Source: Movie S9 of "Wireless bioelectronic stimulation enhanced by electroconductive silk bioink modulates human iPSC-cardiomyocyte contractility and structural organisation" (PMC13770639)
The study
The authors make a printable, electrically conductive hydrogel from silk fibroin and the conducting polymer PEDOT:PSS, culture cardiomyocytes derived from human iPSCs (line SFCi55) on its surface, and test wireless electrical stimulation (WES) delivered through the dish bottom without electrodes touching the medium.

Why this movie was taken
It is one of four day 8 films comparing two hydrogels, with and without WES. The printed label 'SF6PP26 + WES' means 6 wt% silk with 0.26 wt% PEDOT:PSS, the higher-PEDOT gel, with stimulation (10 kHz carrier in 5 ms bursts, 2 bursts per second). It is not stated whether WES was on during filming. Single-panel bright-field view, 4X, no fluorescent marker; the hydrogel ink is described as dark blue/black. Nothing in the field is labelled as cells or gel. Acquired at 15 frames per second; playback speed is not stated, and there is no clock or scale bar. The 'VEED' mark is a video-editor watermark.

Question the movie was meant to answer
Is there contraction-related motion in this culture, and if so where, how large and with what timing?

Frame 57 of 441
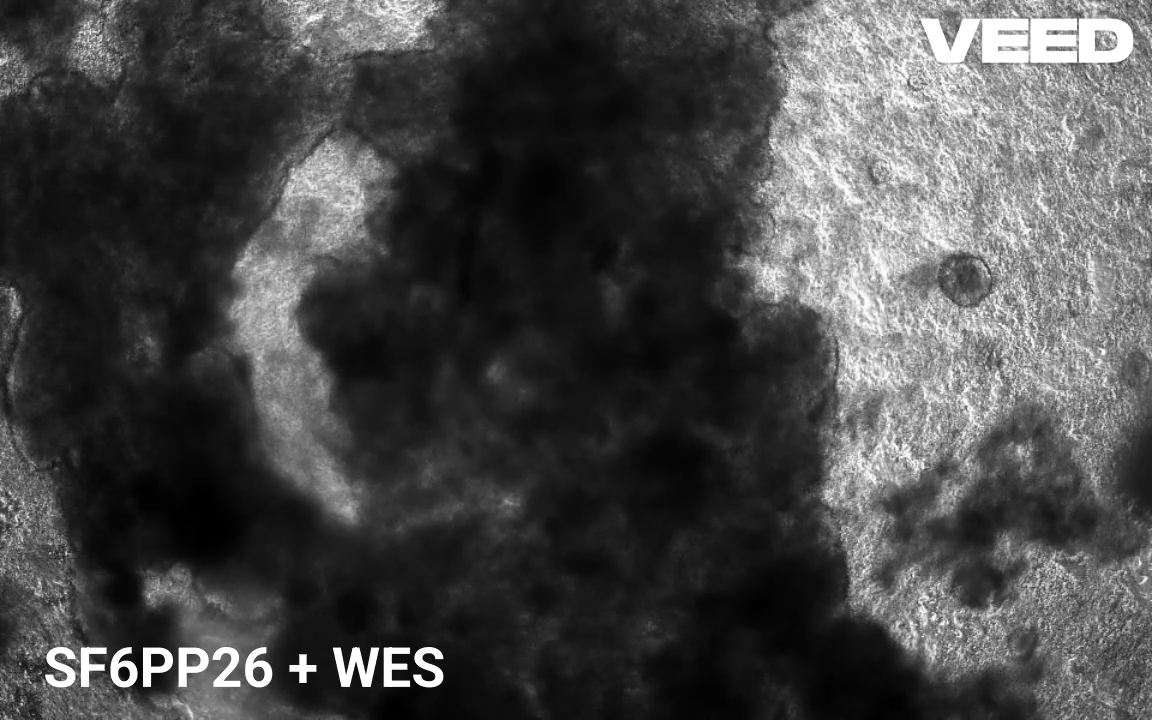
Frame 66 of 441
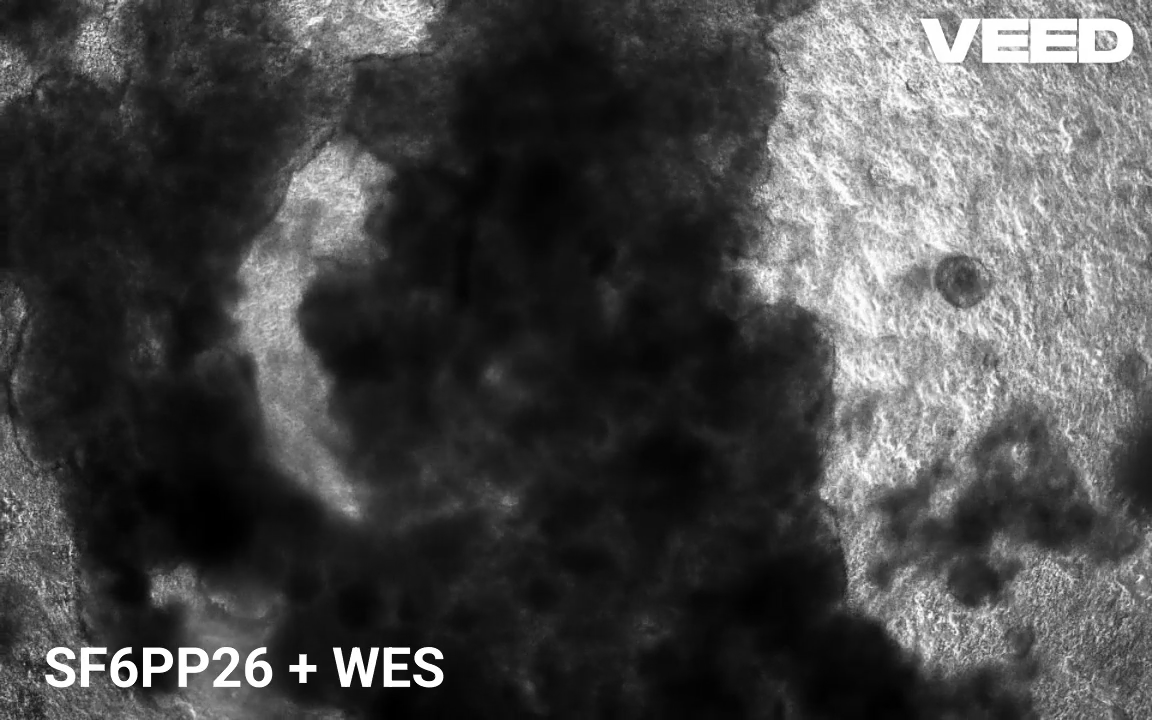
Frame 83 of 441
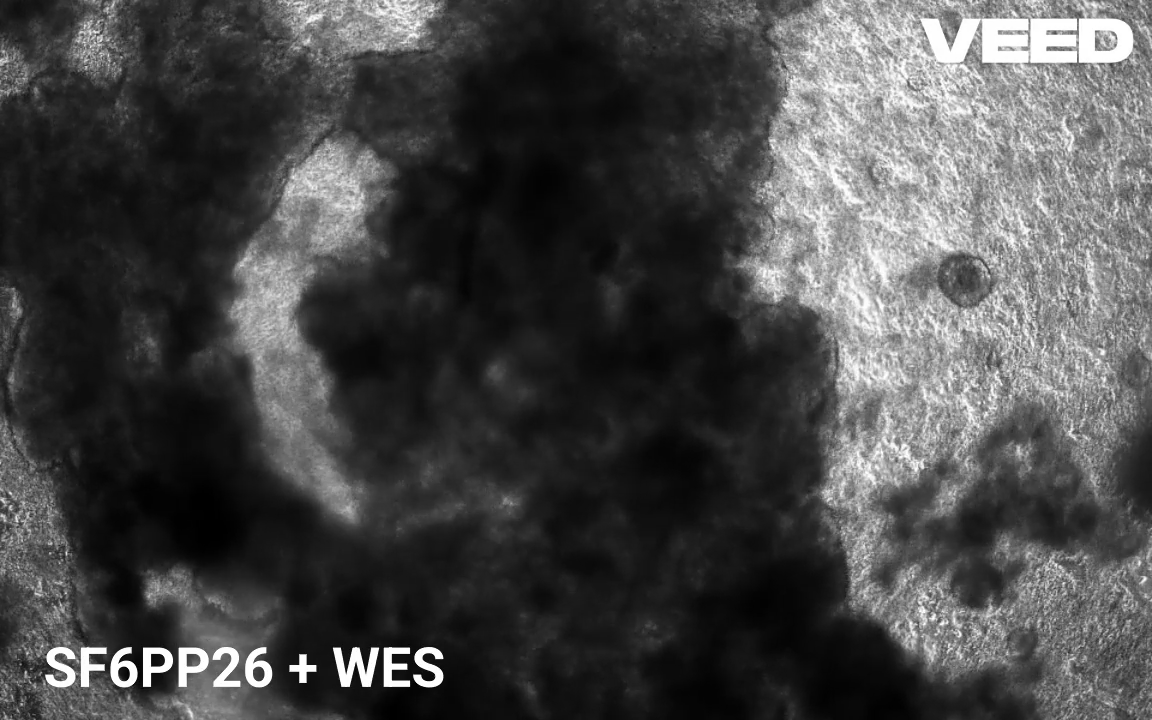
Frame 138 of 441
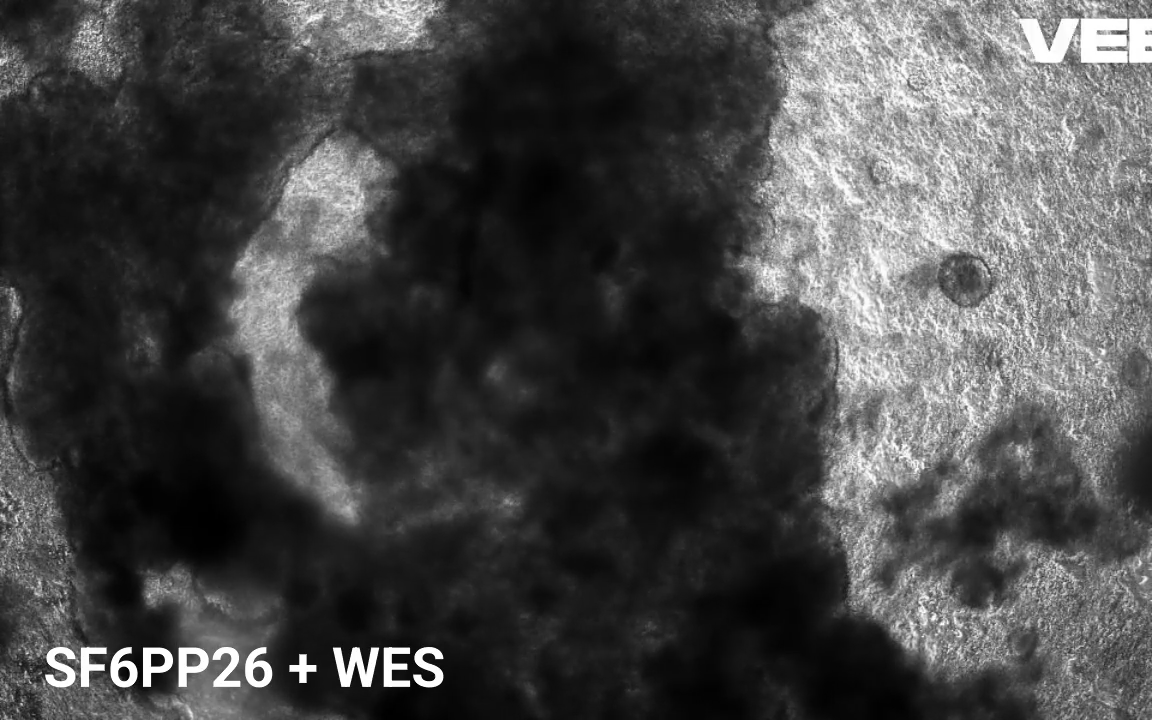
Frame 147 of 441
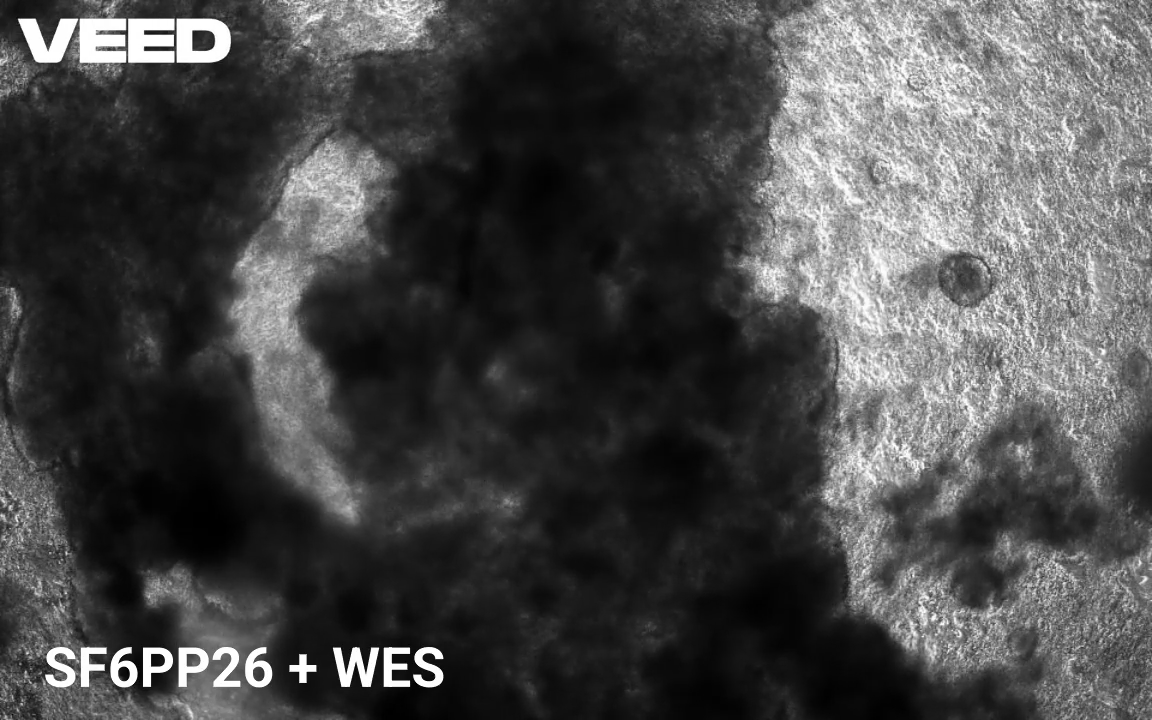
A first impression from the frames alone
Sideways recoil and recovery of focus follow different clocks in every beat. Seen: sideways motion is over in about 0.5 s at 15 images per second, while fine grain, ring-like features and the body's rim need about 0.8 to 0.9 s to return. At a given position the layer is therefore sharper on the way in than on the way out. Inference: the layer probably lifts, sinks or tilts during the pull and settles through a slower process, such as fluid draining back under it or viscoelastic gel recovery, while in-plane tension drops quickly with cross-bridge detachment. Residual low-level contraction acting mainly in depth is another possibility. A single sideways contraction trace would miss this slow phase.

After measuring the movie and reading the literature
Focus seems to recover after the sideways twitch
In all four complete beats of one film, the layer beside the beating mass slides back slightly before it looks sharp again, but video compression alone can create a delay of this kind, so only part of it may be real.

The uncompressed recording and a depth measurement, which this claim needs, do not exist here, and a compression control went partly against it. Within those limits, this is what the film shows.

The dark mass pulls its surroundings inward about once every 21 camera images. The pale layer to its right is dragged about 4.4 px left and 1.3 px down and blurs as it goes. In 4 of 4 complete beats the layer is sharper going in than coming out at the same position. Focus trails sideways motion by 0.7 image at half-recovery, 1.3 at 10% and 2.2 at 5%: about 50-145 ms at the stated 15 images per second. The 0.8-0.9 s figure describes only the last few percent. Decay is only a little slower than the recoil, so "different clocks" overstates a modest delay. Brightness recovers earliest, against a single slow process.

I built films in which blur depended only on position and encoded them. They acquired loops of the same direction and similar size, and at one setting the same coarse tail. All 25 patches showed positive loops in both film and control, and the loop's behaviour in the keyframe beat proved a weak discriminator.

Some evidence still favours a real part. Three and four images after peak, the film is blurrier than a matched control in 4 of 4 beats, although this rests on one setting and one assumed blur curve. The film's loop is steady from beat to beat where the control's is erratic. In-plane return paths loop by -0.21 to +0.42 px across nine patches, against at most 0.04 px in the control, so that non-retracing is not made by that encoding. The dark mass leads the layer by about 0.3 image. A passive layer released unevenly by contracting neighbours fits best. Drainage, viscoelastic settling and depth contraction are untested; no depth was measured.

The other three day 8 films move about a pixel, with sharpness changes near 1%, so they cannot test it.

The source text read and its supplements report rate, amplitude and speed, nothing on focus or recovery path. Its figures could not be opened. Its 22 beats per minute conflicts with about 43 from 15 images per second, so absolute times may be out by two. The nearest paper opened, PMC7511828, already shows cardiomyocyte sheets whose relaxation does not retrace contraction. Only the possible focus delay is left as new.

Verdict: the order is seen in one film; its size cannot be separated from compression, and its mechanism is untested.

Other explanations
1. Final-file compression accounts for essentially all the focus lag (40%). For: checks as above. Against: the 4/4 later-recovery excess and steady beats.

2. An upstream lossy encode (10%; not testable). Its settings are unknown.

3. As the cause of any real part: staggered, multi-directional release (most favoured). For: dark mass and left side lead the layer by about 0.3 image; y lags x on return (10% at 5.81 vs 5.20 images); path loops change sign across the layer. Against: focus lags even y (6.54). Also, under oblique light a depth change could itself shift the image sideways, so the in-plane loops do not prove separate pulls.

4. Fluid drainage or viscoelastic gel settling, as the first reader inferred. For: the paper's bulk gels dissipate energy under imposed strain. Against: decay is only slightly slower than the recoil and the slow tail matches a codec control. No direct test.

5. Residual contraction in depth: not testable here.

6. Exposure motion blur predicts the opposite loop, since the faster inward stroke is the sharper; a single static focus-position curve gives no loop before encoding (raw synthetic about 0). Both rejected as sole causes.

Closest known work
PMC7511828 (opened by passages), the nearest: hiPSC-CM sheets in which contraction starts in one region and maximal relaxation motion lies elsewhere, with fast and slow relaxation components. Same: relaxation does not retrace contraction. Different: in-plane, monolayers, no focus signal. Left as new: only a possible focus delay in one film.

PMC10643565 (opened by passages): multifocal bright-field measurement of beating hiPSC-CM clusters in hydrogel. Same: argues that 2D methods are ill-suited to 3D motion. Different: deliberate multi-plane imaging; no focus-versus-sideways lag in passages read.

PMC5805275 MUSCLEMOTION (opened): searches for focus, out-of-plane, z-axis and brightness gave no match.

PMC7538907, PMC3762859 (not opened; abstract openings): cells deform gels out of plane.

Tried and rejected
Repeated frames collapsed before timing. Plain sharpness in dark patches dropped: encoder transients at the first frame and mid-movie keyframe. Left-edge patch dropped: moving watermark. Cross-correlation gave only a 0.2-image lag; level-crossing times used because the onset is simultaneous. First codec simulation was looped before encoding and was replaced. A check returned nothing. My earlier argument that the keyframe beat excludes the codec was withdrawn as weak: codec loops are also low in beat 4. My earlier argument from patch-to-patch sign was withdrawn: 25/25 positive in both film and control.

